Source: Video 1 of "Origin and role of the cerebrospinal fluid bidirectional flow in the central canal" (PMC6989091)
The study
The authors inject fluorescent tracers into the brain ventricles of zebrafish embryos, image the cerebrospinal fluid (CSF) in the central canal of the spinal cord, and combine measurements with modelling to ask what drives its movement and what it does in development.

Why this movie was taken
It is a representative recording from the basic description of CSF movement in a wild-type embryo at 30 hours post fertilization. Green fluorescent beads, 20 nm across, were injected into the diencephalic/mesencephalic ventricle and serve as tracers of the fluid; being so small, they also undergo Brownian motion. In the standard protocol the injection mix also contains Texas Red dextran and alpha-bungarotoxin, which paralyses the embryo, and imaging starts about one hour later. Single greyscale panel, side view, spinning disk confocal, acquired at 10 Hz; printed clock 0.0 to 29.9 s. Rostral (R) left, caudal (C) right, dorsal (D) up, ventral (V) down. An arrow labels the central canal. Scale bar 20 µm.

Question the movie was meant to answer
How do beads carried in the CSF move within the central canal, in what direction and how fast, and is the motion the same throughout the canal?

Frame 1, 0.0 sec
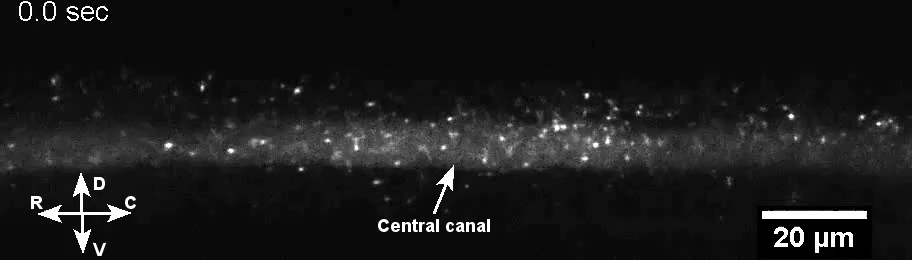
The central canal is a fluid-filled tube running the length of the spinal cord, continuous with the brain ventricles and lined by neuroepithelial cells, with the floor plate along its ventral side. From other work in zebrafish embryos, cilia in the canal move most in its ventral part (PMC6143598), and only these ventral cilia are motile and tilted caudally, the dorsal wall gaining motile cilia later (PMC10617989). Cilia beating ventrally could push CSF caudally there, and in a narrow, nearly closed tube that fluid would have to return dorsally. Heartbeat and body movement could also shift CSF, but alpha-bungarotoxin, if used here as in the standard protocol, removes muscle contraction. The beads will test whether direction and speed vary with dorsoventral position.

At this moment the tracer has already travelled from the brain ventricle into the cord, so the two compartments communicate. The canal holds it as a hazy band roughly 7–8 µm tall near the arrow, with a sharp ventral limit and a looser dorsal one. The haze is probably unresolved or out-of-focus beads, and the brightest spots may be clumps, since single 20 nm beads diffuse micrometres within one exposure. Spots beyond the band, mostly dorsal, may be stuck to or inside tissue. One frame cannot reveal flow.

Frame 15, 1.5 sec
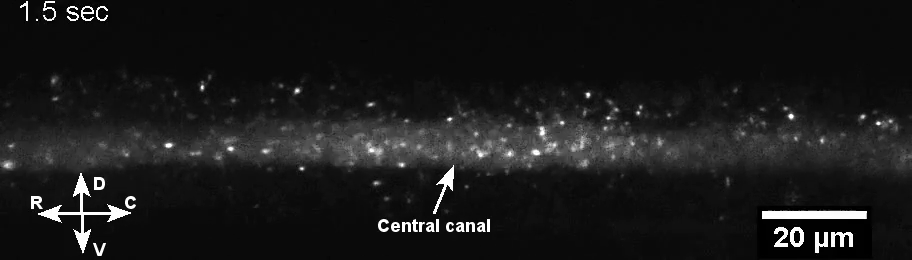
CSF in the dorsal canal is moving rostrally here. A bright bead clump just inside the dorsal border drifts about 3 µm toward the head in the first 0.9 s, roughly 3–4 µm/s. It then sinks nearly 4 µm toward the canal centre while its rostral advance stalls, and neighbours behind it begin a similar path. Such persistent, shared movement is difficult to explain by Brownian motion alone and suggests local recirculation, probably where dorsal fluid turns into the ventral stream.

Many spots outside the canal, and some along its lining, stay put, supporting the idea that they are stuck. They also show that the embryo is still, so this is fluid motion rather than tissue shift.

Ventral beads change from frame to frame too fast to match securely, so caudal flow there is not yet demonstrated. Rostral dorsal flow fits the cilia-driven return stream, but cilia are not visible, and 1.5 s cannot exclude a heartbeat-linked pulse.

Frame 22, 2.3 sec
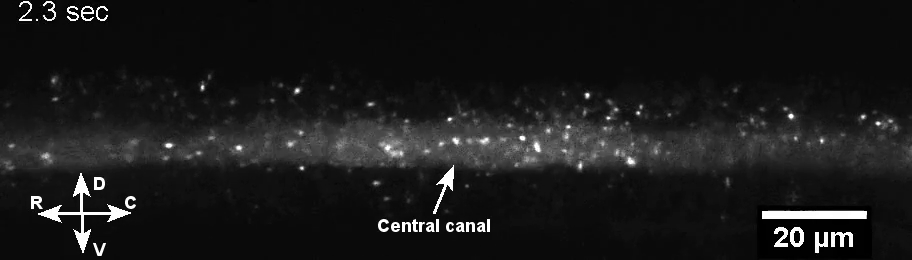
CSF is now moving in opposite directions within the same stretch of canal. Near the ventral border, a bright clump shifts caudally by about 3 µm between 2.0 and 2.3 s, roughly 10 µm/s if it is the same clump throughout. A clearer bead just ventral of mid-canal creeps caudally at only about 2 µm/s. Meanwhile, farther along, a mid-canal clump travels about 4–5 µm rostrally and rises more than 2 µm, with two neighbours ahead of it also drifting rostrally.

This is the first, still tentative, evidence for ventral caudal flow. Simultaneous opposing motion is hard to explain by a uniform heartbeat-linked pulse and fits local propulsion, probably by beating ventral cilia, with fluid returning more dorsally.

The streams are not neatly layered. Several ventral beads gather and lift about 2 µm toward the centre within 0.4 s, suggesting a local swirl that exchanges fluid between levels. Brownian jumps and out-of-plane motion still make individual bead identities uncertain.

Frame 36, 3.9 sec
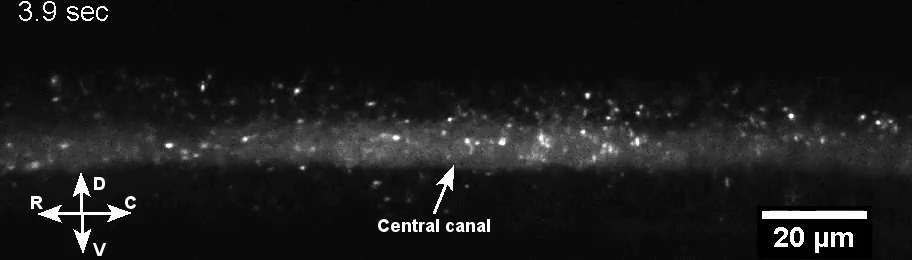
CSF appears to recirculate locally as well as sliding past in two opposed streams. Toward the caudal end of the bead-rich stretch, a ventral clump moves about 1.5 µm caudally and rises about 2.5 µm by 3.0 s. It then lingers near mid-canal before edging rostrally. Farther rostral, a second clump sinks and may then be swept caudally, rise and turn back rostrally, although its fast caudal step could be a mistaken match. Both paths rotate in the same sense: caudal below, rostral above. Beating ventral cilia could generate such shear and swirls, but neither cilia nor beat is visible, and a tracked spot also wanders about 1 µm vertically in a second, so one such path does not prove a swirl.

Several other mid-canal beads also hardly advance for about a second, as expected near a zero-velocity level between opposing streams. At least one of these, a faint bead caudal of the arrow, has not moved since the start and is probably attached to a side wall.

Depth alone does not set direction: one bead in the ventral half drifts rostrally about 3 µm while sinking, and a dorsal one creeps caudally. This suggests swirls, Brownian motion or out-of-plane motion blur the mean profile.

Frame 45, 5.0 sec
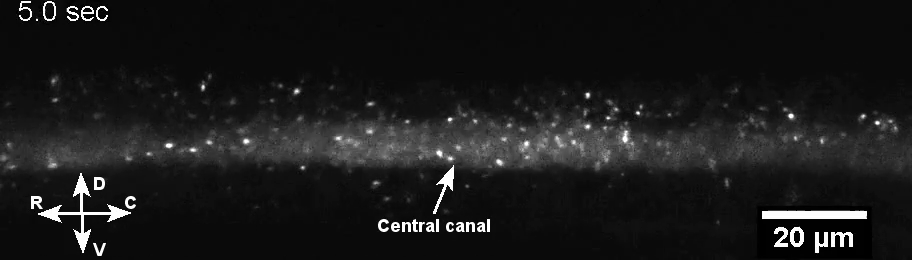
CSF keeps its opposed streams, and tracer moves between levels as it travels. Caudal of the arrow, a mid-canal bead clump rises about 2 µm while drifting rostrally about 3 µm by 4.7 s, roughly 4 µm/s, then begins to sink. Two ventral spots lie slightly rostral of it by 5.0 s, but I can't confirm that either is the same clump. Meanwhile, a likely bead beside the ventral border moves caudally about 1–2.5 µm between 4.5 and 4.7 s, after barely advancing since 4.3 s.

Another clump hovers near mid-canal from 4.3 to 5.0 s, shifting less than 1 µm net. That fits a low-velocity level between the streams, though 0.7 s is too short to tell slow fluid from a random pause. This coexistence of rostral, caudal and nearly stationary beads argues against one pulse moving the whole column.

The halting caudal motion needs no special cause: random steps of roughly 0.4 µm between frames exceed the distance a slow stream carries a bead in that time. Ventral cilia pushing unevenly could add to it. The tracer haze shows no clear net displacement, as expected if opposing streams largely balance.

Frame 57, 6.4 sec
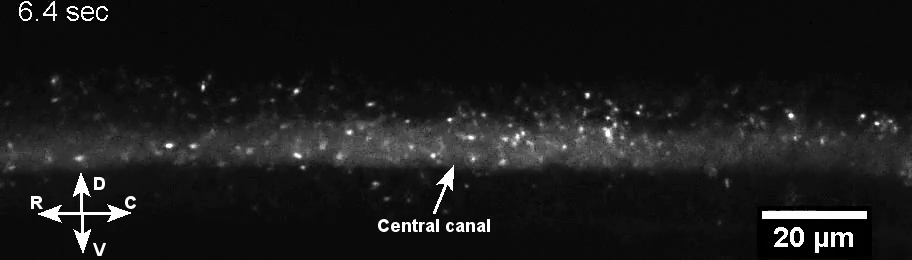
CSF continues to circulate in opposing streams, with a smaller reversal along the ventral wall. Rostral of the arrow, a bead moves about 6 µm caudally between 5.0 and 5.7 s, near 9 µm/s, at or just below mid-canal. If matched correctly, it is the longest caudal run so far and strengthens the case for a ventral stream. Caudal of the arrow and slightly dorsal of mid-canal, a clump travels about 3 µm rostrally from 5.9 to 6.4 s, roughly 6 µm/s. Another mid-canal bead averages only about 1 µm/s.

Beside the ventral border just caudal of the arrow, however, a bright bead runs rostrally along the wall for about 5 µm from 5.0 to 6.4 s, between 3 and 4 µm/s, lifting slightly only at the end. This persistent run is against the expected ventral stream. Just rostral of where it is heading, one or two beads rise 2–3 µm from the ventral side toward mid-canal between 5.9 and 6.4 s. Rostral wall flow feeding a local updraft would make a small eddy turning opposite to the main loop. Beating cilia could produce it by driving fluid caudally at their tips while some returns beneath or between them, but cilia are unseen, so that remains a guess.

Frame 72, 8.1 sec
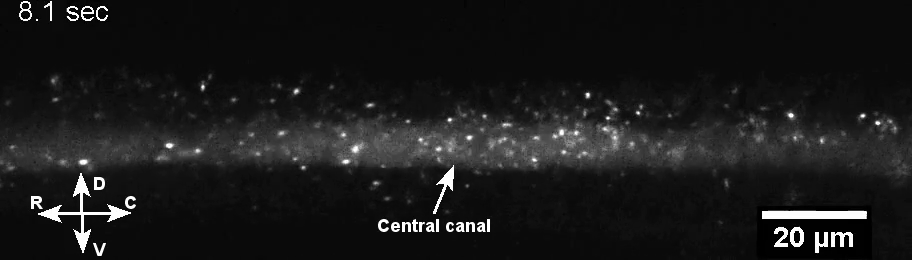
CSF keeps its opposed pattern, and the ventral caudal stream now has its best-followed bead. Caudal of the arrow, a bead hugging the ventral wall barely moves from 7.3 to 7.5 s, then is carried caudally, covering about 3.5 µm by 8.1 s while lifting about 1 µm. A nearby ventral clump, if matched correctly, moves about 4 µm caudally between 6.9 and 7.3 s, near 10 µm/s, while rising. Dorsal of them, two beads drift rostrally about 2.5 and 4 µm by 7.3 s, then nearly stall. Just caudal of the arrow, another clump climbs about 3 µm from the ventral side by 7.8 s and lingers just dorsal of mid-canal, rising where beads also rose at 5.9–6.4 s, so a local updraft may persist there.

Ventral cilia probably drive the shear. The stop-and-go motion is about what random bead jumps on a slow stream would give, so it need not mean that the cilia beat unevenly.

One bright bead farther rostral stays fixed throughout at mid-canal height, probably attached to a side wall.

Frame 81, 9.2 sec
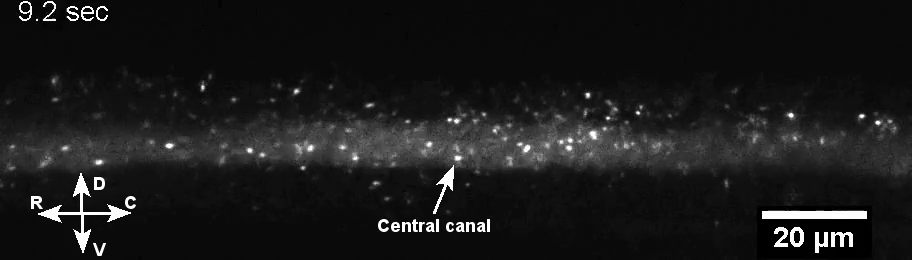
CSF still circulates in opposing streams, and the dorsal return now has its clearest tracer. Caudal of the arrow, a bright clump starts in the dorsal half and travels about 6.5 µm rostrally between 8.2 and 9.2 s, sinking about 3 µm to mid-canal. Two beads nearer the dorsal border move only about 2 µm rostrally, and one of them nearly stops on reaching the border. This would fit return flow slowed by drag at the wall.

Ventral fluid goes the other way: far rostral of the arrow, a bead along the ventral wall moves about 3 µm caudally over the interval, and one just caudal of the arrow moves about 2 µm if matched correctly. Another ventral bead makes little net progress.

Between the streams, a likely single bead rises about 4 µm and drifts 3 µm rostrally from 8.5 to 8.9 s, as if passing from ventral to dorsal fluid. Unseen ventral cilia remain the probable driver. These wall-hugging beads are slower than the earlier caudal jumps near 10 µm/s, which perhaps reflect flow nearer cilia tips or mismatched beads.

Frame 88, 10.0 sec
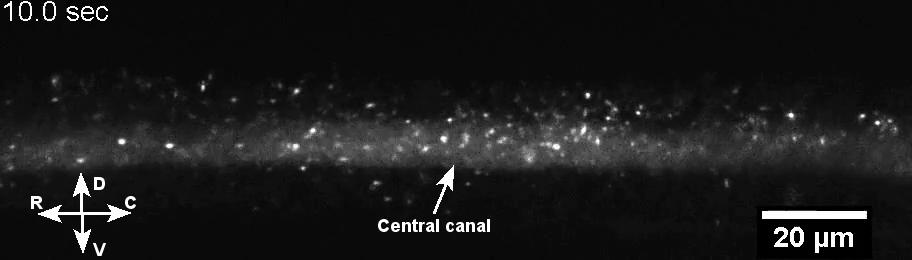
CSF completes much of a recirculating loop within this interval. Beside the arrow, a ventral bead is carried about 3 µm caudally from 9.2 to 9.6 s, roughly 7 µm/s, then lifts about 1.5 µm and turns rostrally by 9.7 s. A fainter spot continuing upward may be the same bead. Just above it, a dorsal bead does the converse, drifting about 2 µm rostrally while sinking more than 3 µm by 10.0 s. Farther caudal, mid-canal clumps also move 2–3 µm toward the head, some slowing as they go. These paths fit ventral propulsion with a rostral return, plus vertical exchange, probably driven by unseen cilia.

A bright clump sinks nearly 2 µm by 9.4 s, hovers, then fades into a blur, suggesting that it leaves the focal plane. CSF or diffusion therefore probably also moves tracer from side to side, so some apparent stalls in earlier notes may be motion across the canal.

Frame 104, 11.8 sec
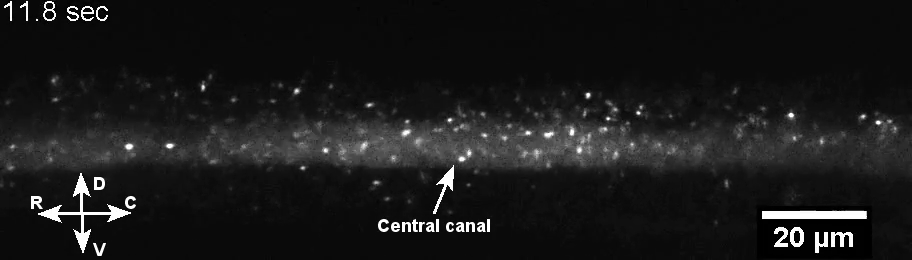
CSF keeps its opposed streams, with the faster motion now on the dorsal side. In the busy stretch caudal of the arrow, a short string of beads rises slightly and sweeps rostrally along the dorsal half, about 4 µm between 11.3 and 11.8 s. If the same beads formed the oblique chain at 10.9 s, the run is about 8 µm at roughly 9 µm/s, faster than most earlier dorsal tracks.

Below it, a bead clump drifts about 3 µm rostrally near mid-canal by 10.6 s, then appears to turn caudally and lift, as in the recirculation seen before. A neighbour sinks to the ventral border by 11.3 s. Two ventral beads beside the arrow make only about a micrometre of caudal progress, so the stream is uneven there; patchy beating by unseen cilia or wall drag are possible reasons.

Far rostrally, a mid-canal bead drifts about 1.5 µm caudally by 10.9 s, then stops, perhaps caught on a side wall or cilium.

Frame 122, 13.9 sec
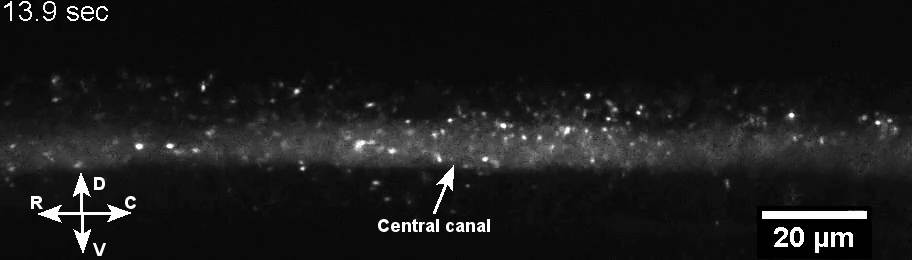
CSF still recirculates, and the dorsal return ends locally in a stall. Caudal of the arrow, a bright clump in the dorsal half moves about 3.5 µm rostrally from 12.2 to 12.9 s, near 5 µm/s, while rising about 1 µm. It then hovers near the dorsal border until 13.9 s, consistent with drag or brief trapping at the wall.

Just ventral of it, a mid-canal bead sinks about 1 µm and drifts more than 1 µm rostrally between 13.0 and 13.2 s, as a second bright bead appears near the ventral border below it. The two come together at 13.3 s, after which one bright bead settles ventrally and drifts little. It may have sunk from the return flow toward the ventral stream, where unseen cilia probably push, or it may be the bead that was already ventral; the frames do not separate these. Beside the arrow, a ventral bead steps about 1.5–2.5 µm caudally by 12.2 s, depending on the match, then is lost.

Far rostrally, the mid-canal bead I suggested was caught creeps another 2 µm caudally, mostly after 12.9 s, while its neighbour stays fixed; it was therefore at most briefly held, or sits in slow fluid.

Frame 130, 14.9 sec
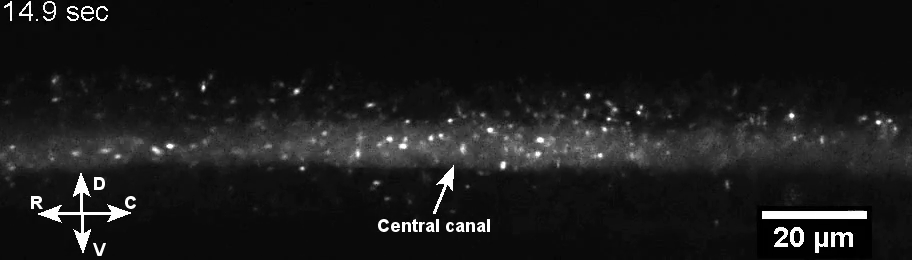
CSF keeps its opposed streams, and fluid near the arrow now shows both at once. A ventral bead just rostral of the arrow tip barely moves until 14.3 s, then is carried about 4.5 µm caudally by 14.9 s, roughly 7 µm/s, while rising 1–2 µm. Farther caudal, the clump that had stalled at the dorsal border moves off again, travelling about 2.5 µm rostrally, mostly after 14.5 s. Its earlier pause was therefore temporary, from slow wall fluid or brief contact. Farther caudal still, another bright clump in the dorsal half runs nearly 4 µm rostrally by 14.7 s. Random bead motion is enough to explain starts and stops on streams this slow, although uneven ciliary driving could add to them.

Not all dorsal fluid keeps pace: two neighbouring beads directly dorsal of the ventral bead shift less than 1 µm rostrally and sink slightly, perhaps lying near a side wall, where drag is high. Rostral of the arrow, another bead rises nearly 2 µm to mid-canal by 14.4 s while drifting about as far caudally overall, then hovers, as expected between opposing streams.

Far rostrally, the creeping bead advances another 3 µm caudally to approach its fixed neighbour, so it is carried by fluid rather than held.

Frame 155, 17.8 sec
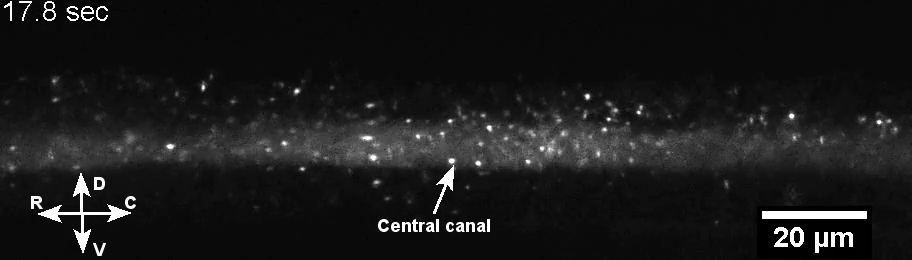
CSF keeps its opposed pattern, but the ventral wall near the arrow again shows fluid going the "wrong" way. Just caudal of the arrow, a bright bead hugging the wall drifts about 3 µm rostrally from 16.9 to 17.8 s, roughly 3–4 µm/s. It covers the same few micrometres of wall, at the same speed, as the bead that ran rostrally at 5.0–6.4 s, which favours a standing eddy fixed to that spot over a passing disturbance. Beside it, a bead that may be one and the same lifts while moving about 2–3 µm caudally by 16.9 s, then swings back rostrally and sinks to the border. Local wall shape or the arrangement of unseen cilia could anchor such an eddy; Brownian jumps contribute to single paths.

Elsewhere the expected streams persist. Rostral of the arrow, a ventral bead advances 3–4 µm caudally by 15.8 s if matched correctly, while from 16.9 s a mid-canal pair rises and at least one bead travels 4–7 µm rostrally, depending on the match.

One of the two slow dorsal beads noted before stays within 1 µm throughout, so it is probably tethered to a wall; the other lingers until about 17.3 s, then shifts rostrally.

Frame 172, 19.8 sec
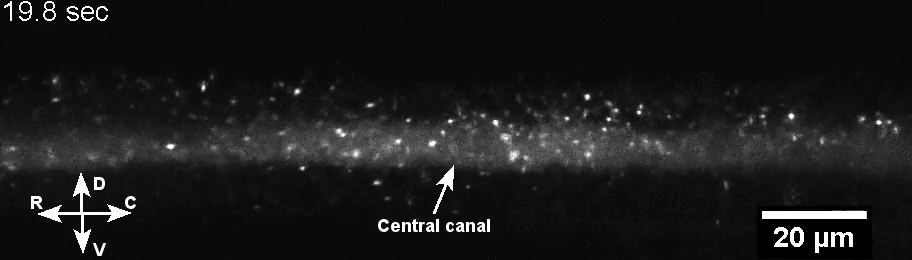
CSF along the ventral wall carries two nearby beads apart, while the bulk streams persist above. The wall-hugging bead at the arrow tip, probably the one noted before, dips, then lifts about 4 µm to mid-canal by 19.8 s and ends about 3.5 µm farther rostral. Its caudal neighbour, only 5 µm away at 17.8 s, is the bead that had been drifting rostrally along the wall. It stalls, lifts about 1 µm, and only then travels nearly 7 µm caudally from 18.1 s, about 4 µm/s and fastest near the end. Rostral creep at the wall and caudal flow just above it would explain this turn, and a small eddy against the floor plate would hold both. One smooth ventral stream explains it less well, though different lateral positions or Brownian motion may contribute.

Farther caudal and dorsal, a bright clump runs about 7 µm rostrally from 19.1 to 19.8 s, near 10 µm/s, possibly after rising from mid-canal. This supports a fast return just above mid-canal. A bead nearer the dorsal border shifts only about 1 µm, slightly caudally, consistent with slow wall fluid or tethering.

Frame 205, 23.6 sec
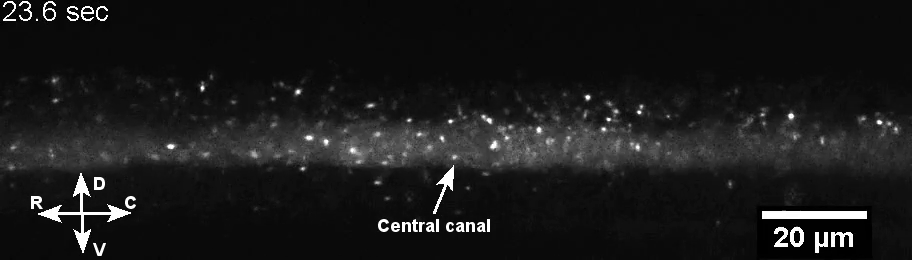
CSF near the arrow appears to carry one bright clump around nearly a complete loop, the fullest circuit yet if it is the same clump throughout. Just caudal of the arrow, it starts in the ventral half and moves about 7 µm caudally from 19.8 to 21.1 s, fastest at the end (6–7 µm/s). It then rises about 3 µm into the dorsal half by 22.3 s while turning back, and sinks while sweeping about 5–6 µm rostrally by 22.9 s, before slowing. A second clump overlaps it at 21.9 s, which makes the later match less secure.

The long caudal and rostral legs need opposing streams, most likely set up by unseen ventral cilia with a dorsal return. The vertical legs do not need a vertical current: a bead that wanders randomly from one stream into the other would trace the same loop. So this circuit supports the opposed streams more strongly than it supports a closed vortex.

The return is uneven: a bead nearer the dorsal border drifts only about 4–5 µm rostrally from 21.8 to 23.6 s, roughly 2.5 µm/s, consistent with wall drag. At the border itself, another moves barely a micrometre, so it is probably tethered or nearly so.

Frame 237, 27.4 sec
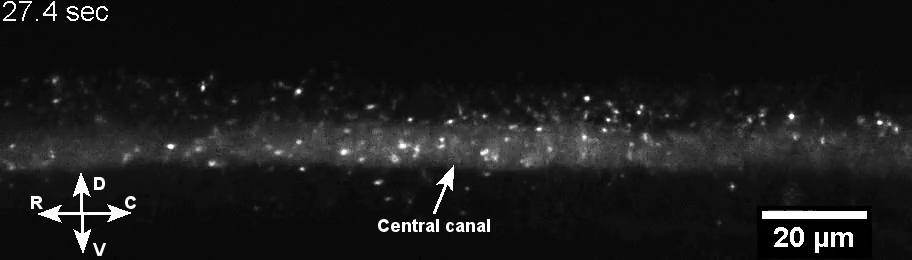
CSF keeps its opposed streams. Rostral of the arrow, bright clumps in the ventral quarter barely progress from 25.5 to 26.1 s. They then seem to merge into one clump that shifts about 3–5 µm caudally by 26.8 s (roughly 4–7 µm/s). By 27.4 s part has gone on caudally and risen about 2.5 µm to mid-canal, if matched correctly. One clump that started among them instead lifts toward mid-canal after 25.9 s and drifts back rostrally, so small differences in height decide which stream takes the tracer. Random vertical jumps could produce both the pause and the parting.

The dorsal return persists above: one bead drifts 3–4 µm rostrally by 24.2 s, and a neighbour, fading as it goes, about 5 µm by 25.5 s, near 2.5 µm/s. Caudal of the arrow, one of a pair at the dorsal border sinks about 2 µm by 24.9 s while its partner stays fixed, so the border holds both tethered beads and beads that rejoin the flow.

Just dorsal of mid-canal above the arrow, a bead wobbles about 1 µm vertically but makes no net progress for 3.8 s. It is more likely loosely tethered, perhaps to a side wall or cilium, than suspended in still fluid.

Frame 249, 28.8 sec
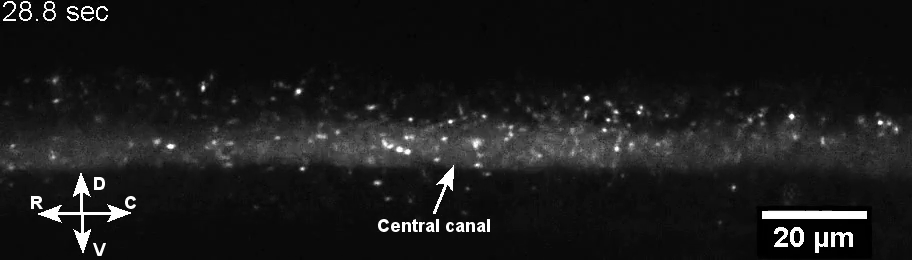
CSF still recirculates, but an eddy near the ventral wall turns the opposite way from the main loop. Just caudal of the arrow, a bright clump near the wall is carried about 4 µm rostrally from 27.6 to 28.1 s (roughly 8 µm/s), rises about 3 µm by 28.5 s, then edges caudally by 28.8 s. A second bead passes it near 28.1 s, so the match is not certain. This is again the stretch of wall where beads ran rostrally at 5.0–6.4 and 16.9–17.8 s, with rising fluid just rostral of it. The recurrence makes a standing local eddy more likely than a chance path. Fluid returning under the tips of beating cilia could cause it, but they remain unseen, and motion across the canal could contribute.

The dorsal return persists beside it. Farther caudal, a well-followed bead in the dorsal half drifts more than 5 µm rostrally over the interval, near 4 µm/s. A bead starting just ventral of the loosely tethered bead above the arrow moves about 3 µm rostrally by 28.1 s, then becomes confused with a neighbour. The tethered bead shifts less than 1 µm, so moving fluid passing so close strengthens the case for tethering, unless the two lie at different lateral depths.

Ventral caudal flow is poorly resolved: a clump rostral of the arrow may jump about 5 µm caudally by 28.3 s, too far for a secure match.

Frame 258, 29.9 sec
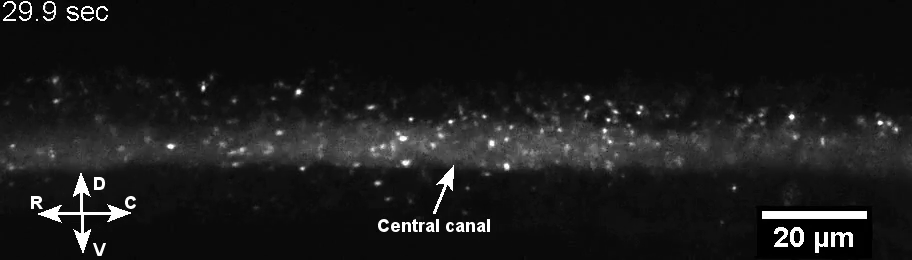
CSF ends the recording still recirculating, and two clumps that meet are carried off into different streams. Rostral of the arrow, two neighbouring clumps just ventral of mid-canal overlap from about 28.9 to 29.3 s, then part. One sinks about 2 µm to the ventral border and makes little net progress. The other edges caudally while rising, then turns rostrally, covering about 2.5 µm by 29.9 s, the same rotation as the main loop.

Just caudal of the arrow, one bead travels about 4 µm caudally from 29.2 to 29.9 s while sinking to the border. A neighbour is carried caudally and up to mid-canal by 29.5 s, then stalls. A border bead nearby instead creeps about 1 µm rostrally before it is lost, another hint of the wall eddy. The bead above the arrow still barely shifts, as expected if tethered.

Across the movie, caudal motion is commoner ventrally and rostral motion commoner dorsally, with local vertical exchange between. That fits propulsion by ventral cilia, but beating was never seen. Taken over all beads, no regular back-and-forth pulse shows at about 2–3 Hz, where a heartbeat would be expected; one of 1 µm/s shared by the whole canal should have stood out.

